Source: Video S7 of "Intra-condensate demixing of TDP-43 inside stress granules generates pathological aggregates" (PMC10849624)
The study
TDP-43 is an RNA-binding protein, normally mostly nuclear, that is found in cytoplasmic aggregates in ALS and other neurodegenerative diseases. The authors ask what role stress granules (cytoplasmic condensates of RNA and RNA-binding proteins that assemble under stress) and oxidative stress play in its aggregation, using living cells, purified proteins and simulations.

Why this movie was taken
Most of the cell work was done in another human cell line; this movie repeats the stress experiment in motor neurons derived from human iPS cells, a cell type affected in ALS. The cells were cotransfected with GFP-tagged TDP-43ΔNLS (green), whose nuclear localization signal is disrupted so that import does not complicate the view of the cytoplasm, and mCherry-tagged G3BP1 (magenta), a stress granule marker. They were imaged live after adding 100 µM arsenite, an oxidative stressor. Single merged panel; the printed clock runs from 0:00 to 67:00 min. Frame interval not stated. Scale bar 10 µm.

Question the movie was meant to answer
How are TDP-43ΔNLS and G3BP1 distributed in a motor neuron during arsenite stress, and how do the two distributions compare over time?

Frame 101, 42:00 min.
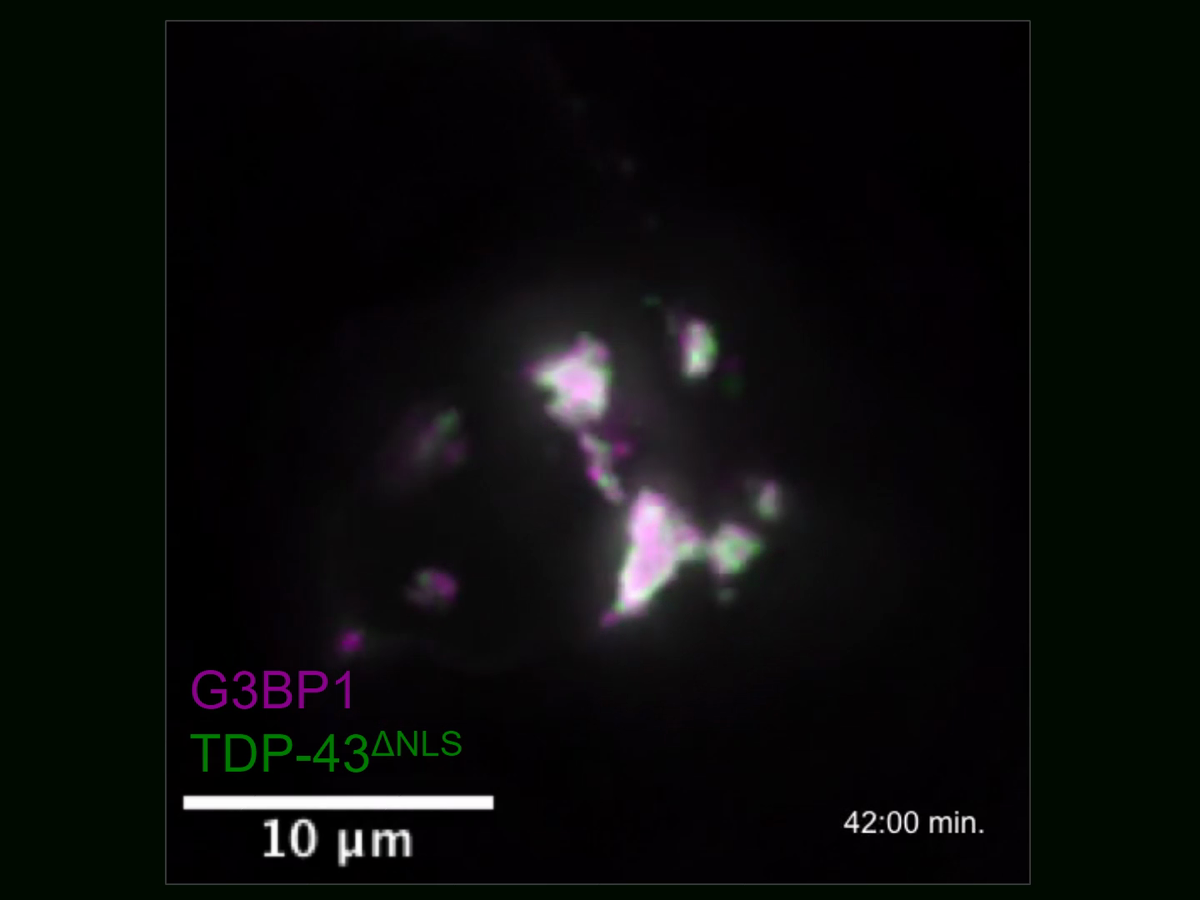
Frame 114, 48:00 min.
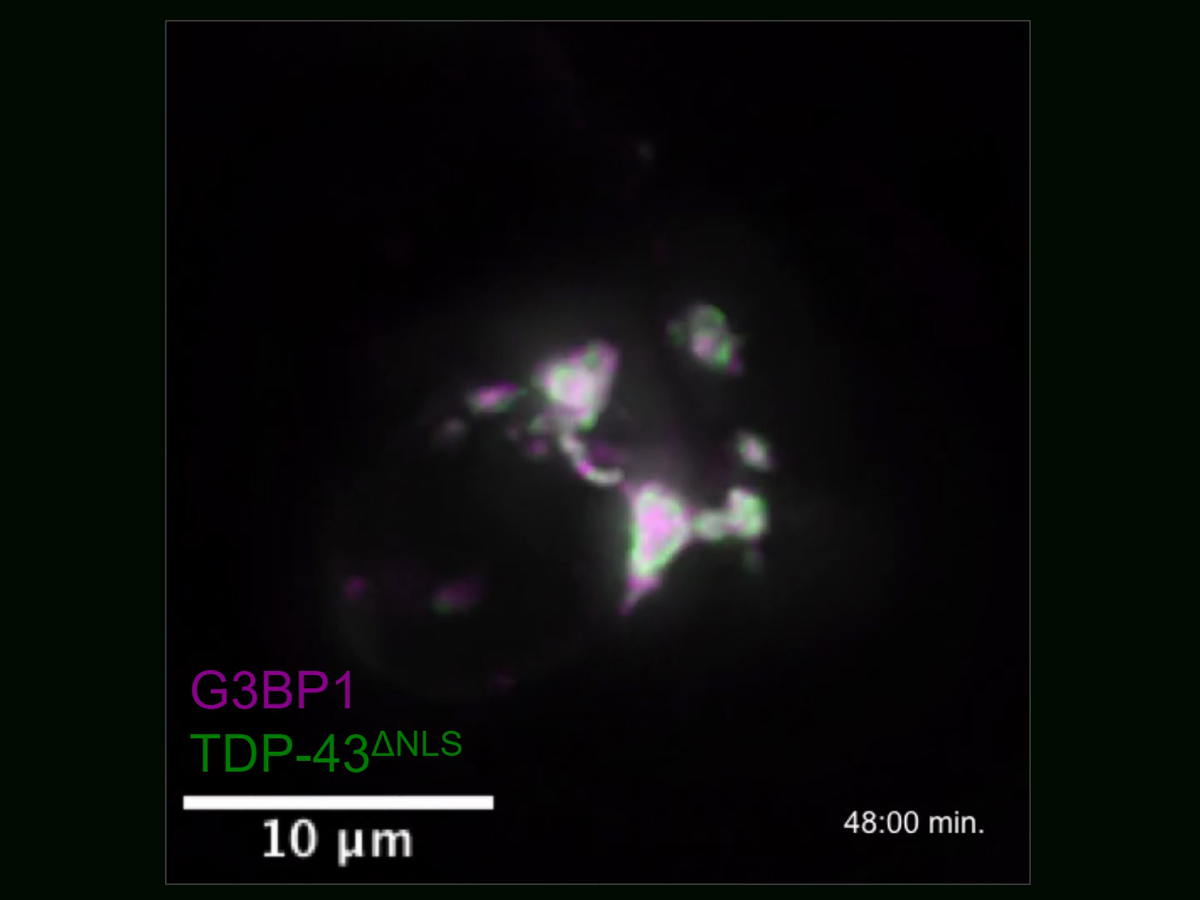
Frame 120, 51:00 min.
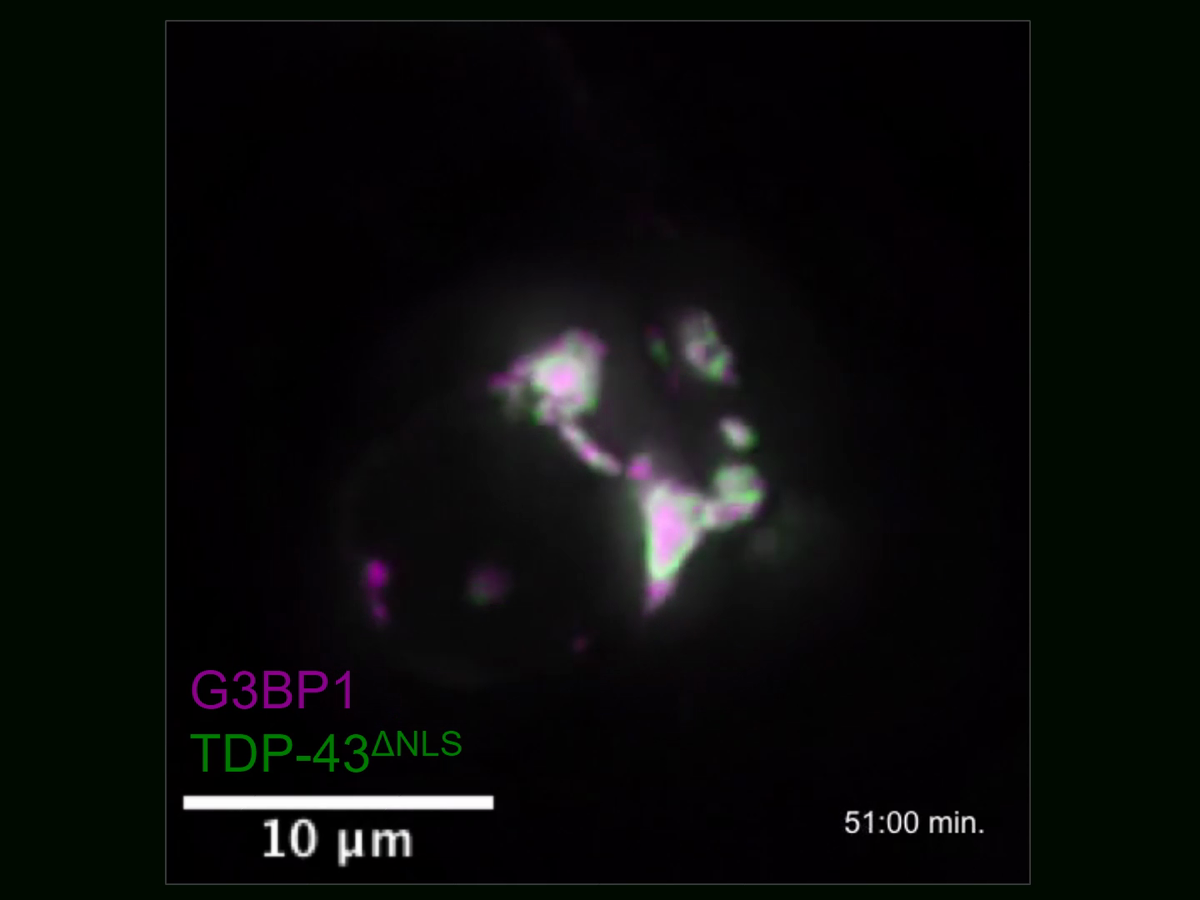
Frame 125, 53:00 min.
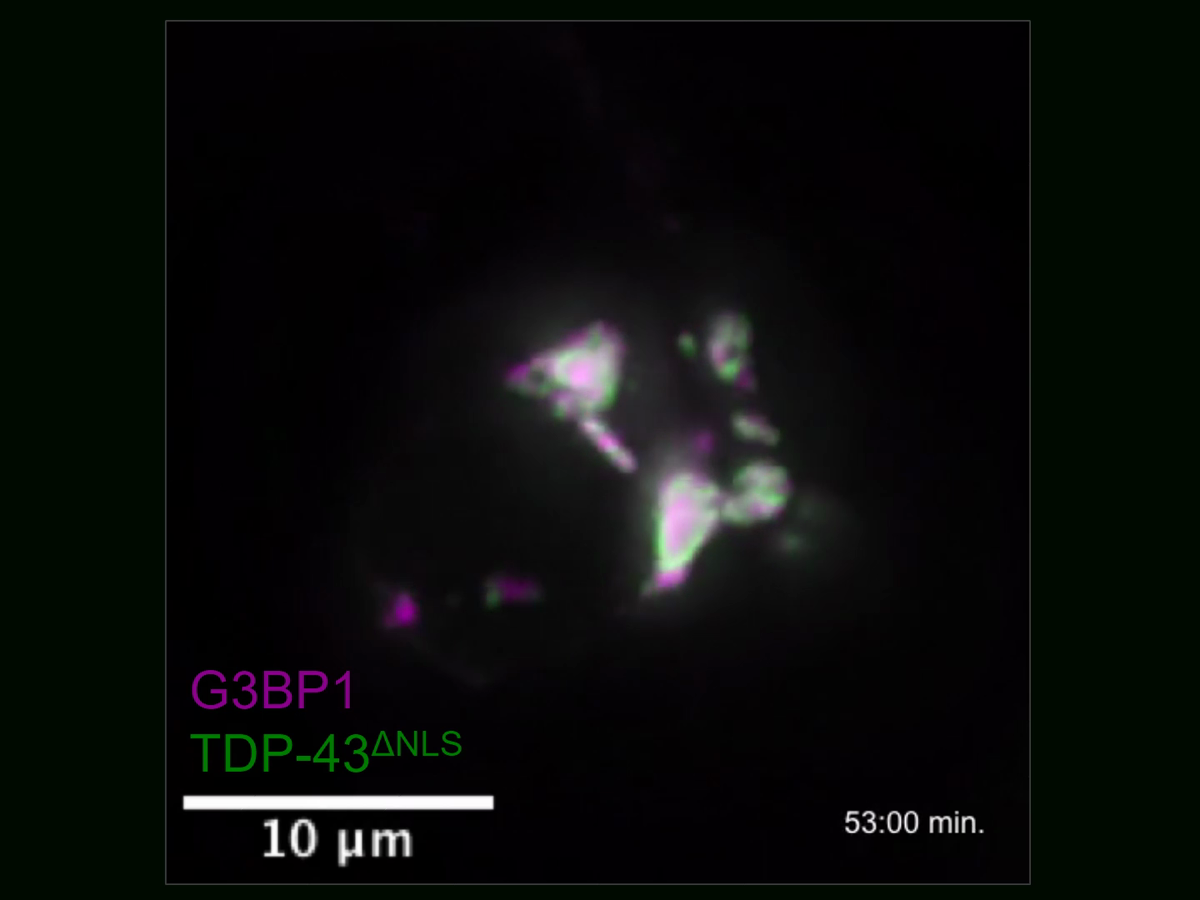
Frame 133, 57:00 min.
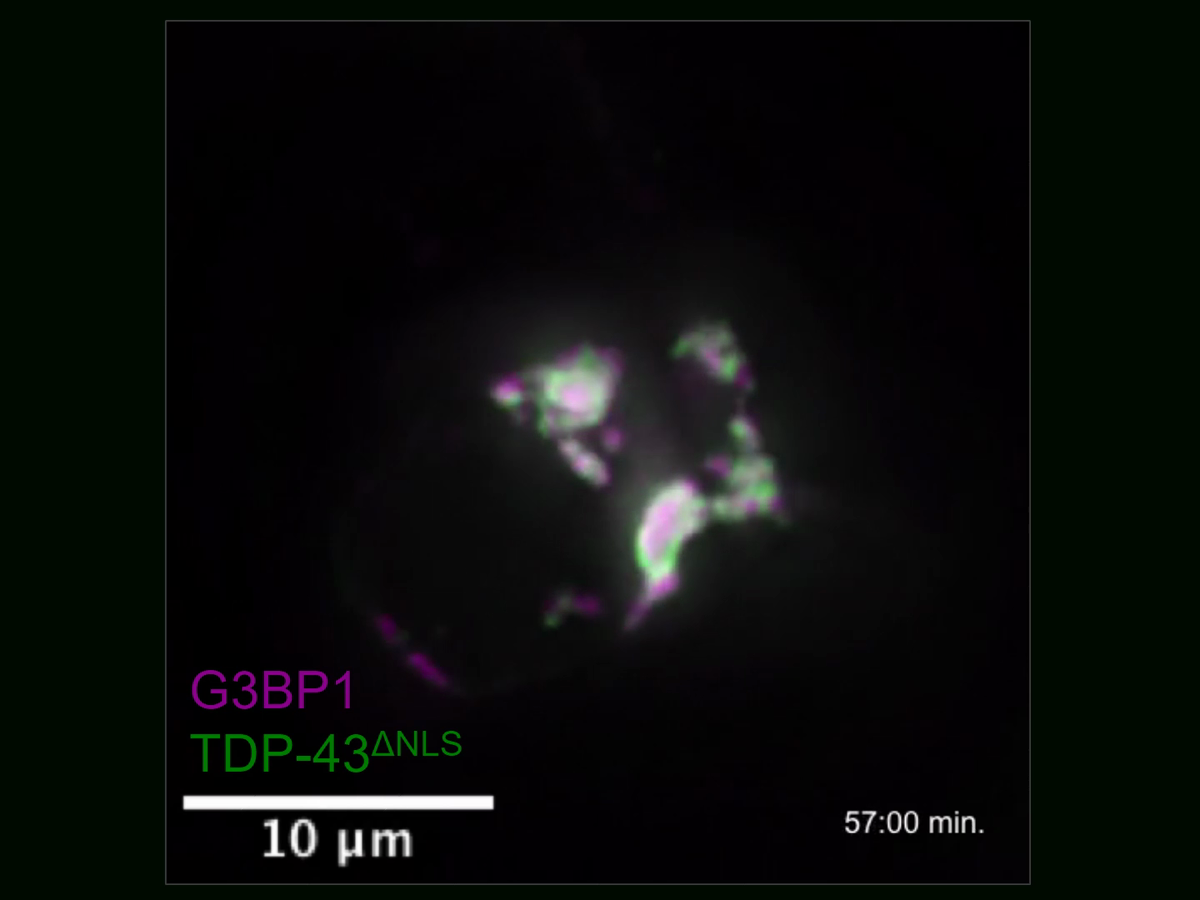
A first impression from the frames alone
G3BP1 puncta and streaks with almost no TDP-43ΔNLS. Seen: small G3BP1-bright structures lie at this border at 42-44 min, dim, then return from about 50 min to the end with little TDP-43ΔNLS, although streaks here carried both proteins at about 21-27 min. Similarly G3BP1-bright material elsewhere carries plenty of TDP-43ΔNLS. Inference: these could be granules with different RNA, or granules that lost TDP-43. A further option comes from established knowledge: GFP is quenched in acidic compartments while mCherry survives, so mCherry-only puncta can mark lysosomes or autolysosomes. Some of these could therefore be granule material captured by autophagy, although the thin curved streaks fit that less well.

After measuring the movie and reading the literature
Some stress granules end up without TDP-43
In one arsenite-stressed motor neuron, a few small structures on the far side of the nucleus carry the granule marker G3BP1 but almost no TDP-43, while the large granules in the same cell hold plenty.

The observation holds in the one motor neuron filmed. Structures on the far nuclear border have a green/magenta ratio of 0.08-0.18 at 42-44 min and -0.06 to 0.25 from about 50 min onward, while large granules read about 0.8-1.15. Bleaching and lateral misalignment are not the cause. Compression may push the lowest values to zero.

Several tests came out against a wider claim. I first thought small granules in general lose TDP-43. In this movie granule area and ratio are unrelated in all 14 frames tested, and in S5 the relation runs the other way in 4 of 8 frames. In S3 small granules do fall, from a median of 0.89 to 0.09 by about 55 min, but large ones fall with them until about 32 min, only 4 of 8 small ones are low at the end, and the late correlation with area is not significant. Of seven long S3 tracks three fall, three are low when first linked and one rises. The size rule is withdrawn.

The reader's history also needs correcting. The streak that held both proteins at 21-28 min moved over the nuclear face and stayed mixed. Small puncta beside it were already poorer in TDP-43 at 24-33 min, but could not be followed without a gap to the late puncta. The mixed body became two-sided and split at about 58-60 min into a TDP-43-bearing and a G3BP1-rich piece. That is a single event.

I favour separation of G3BP1 material from TDP-43 during demixing, at about 55%. In favour are the split, the S3 falls, and few low small objects in the non-demixing mutant S6 (3 of 138) against S5 (16 of 104); objects recur between frames, with one cell each. Granules poor in TDP-43 from early on remain a serious rival at 25%. Acidic quenching is possible at 10%. The cause is untested: no pH, RNA or z-stack data exist.

Fig. 6A seems to show this cell with the magenta border spots at 60 min, uncommented. The paper reports demixing and granule fragmentation, and the supplement has no figure on this experiment. Six searches found no closer report (the first of them returning the source itself). What remains as new is small: a description of TDP-43-free G3BP1 structures in one neuron. A pH-resistant tag, RNA FISH and 3D tracking in many neurons would decide.

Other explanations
1. Granules low in TDP-43 from early on (different RNA or local supply): 25%. For: rim puncta already 0.12-0.67 at 24-33 min; 3 of 7 S3 tracks low when first linked. Against: S3 small granules as a group begin at 0.89 with 0 of 57 low. Not separable here without RNA labelling and complete tracks. 2. Acidic compartment quenching GFP: 10%. For: mCherry-only signal is the usual sign, and no pH test exists. Against: thin rim-hugging streaks that split; few low objects in S6, though that is a different cell line and variant. 3. Focus or rotation: likely explains the streak leaving the rim and the dimming at 45-48 min, not the colour ratio; axial chromatic offset was not testable. With 4. display, compression or sequential capture: 10% together; neighbours keep green in the same frame and no displaced green partner is seen, but compression lowers the smallest ratios. 5. Bleaching: contradicted by rising green.

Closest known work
PMC10849624 (opened, the source) is nearest: same cell, demixing, separation and fragmentation of granules; what is left is only the description and ratios of G3BP1-only border structures and one splitting event. PMC13738541 (opened in part): arsenite demixing of TDP-43 in granules under redox control; no TDP-43-free granules in passages read. PMC7650667 (opened in part): in yeast TDP-43 foci co-localize with granules less over time (93.6% to 75.9%), the TDP-43 side of separation. Not opened, abstract openings only: PMC12870388 (tandem granulophagy reporter), PMC7870978 (multiphasic condensates in vitro).

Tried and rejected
General size rule: withdrawn, unsupported in S7 (0 of 14 frames) and reversed in S5 (4 of 8). The earlier S7 split into small and large was misleading, because border puncta of 1-2 square microns were counted as 'large' in some frames and few small objects were present. S3 statistics first included the printed label's letters, then redone. Streak turning into puncta: rejected. Segmentation that cut off the rim replaced. Cytosolic depletion readout: green p20 stayed 18-23, so no support for depletion, and out-of-focus light limits it. Unbroken tracking of the rim puncta at 33-42 min: failed (a check returns no rim objects from frame 97).

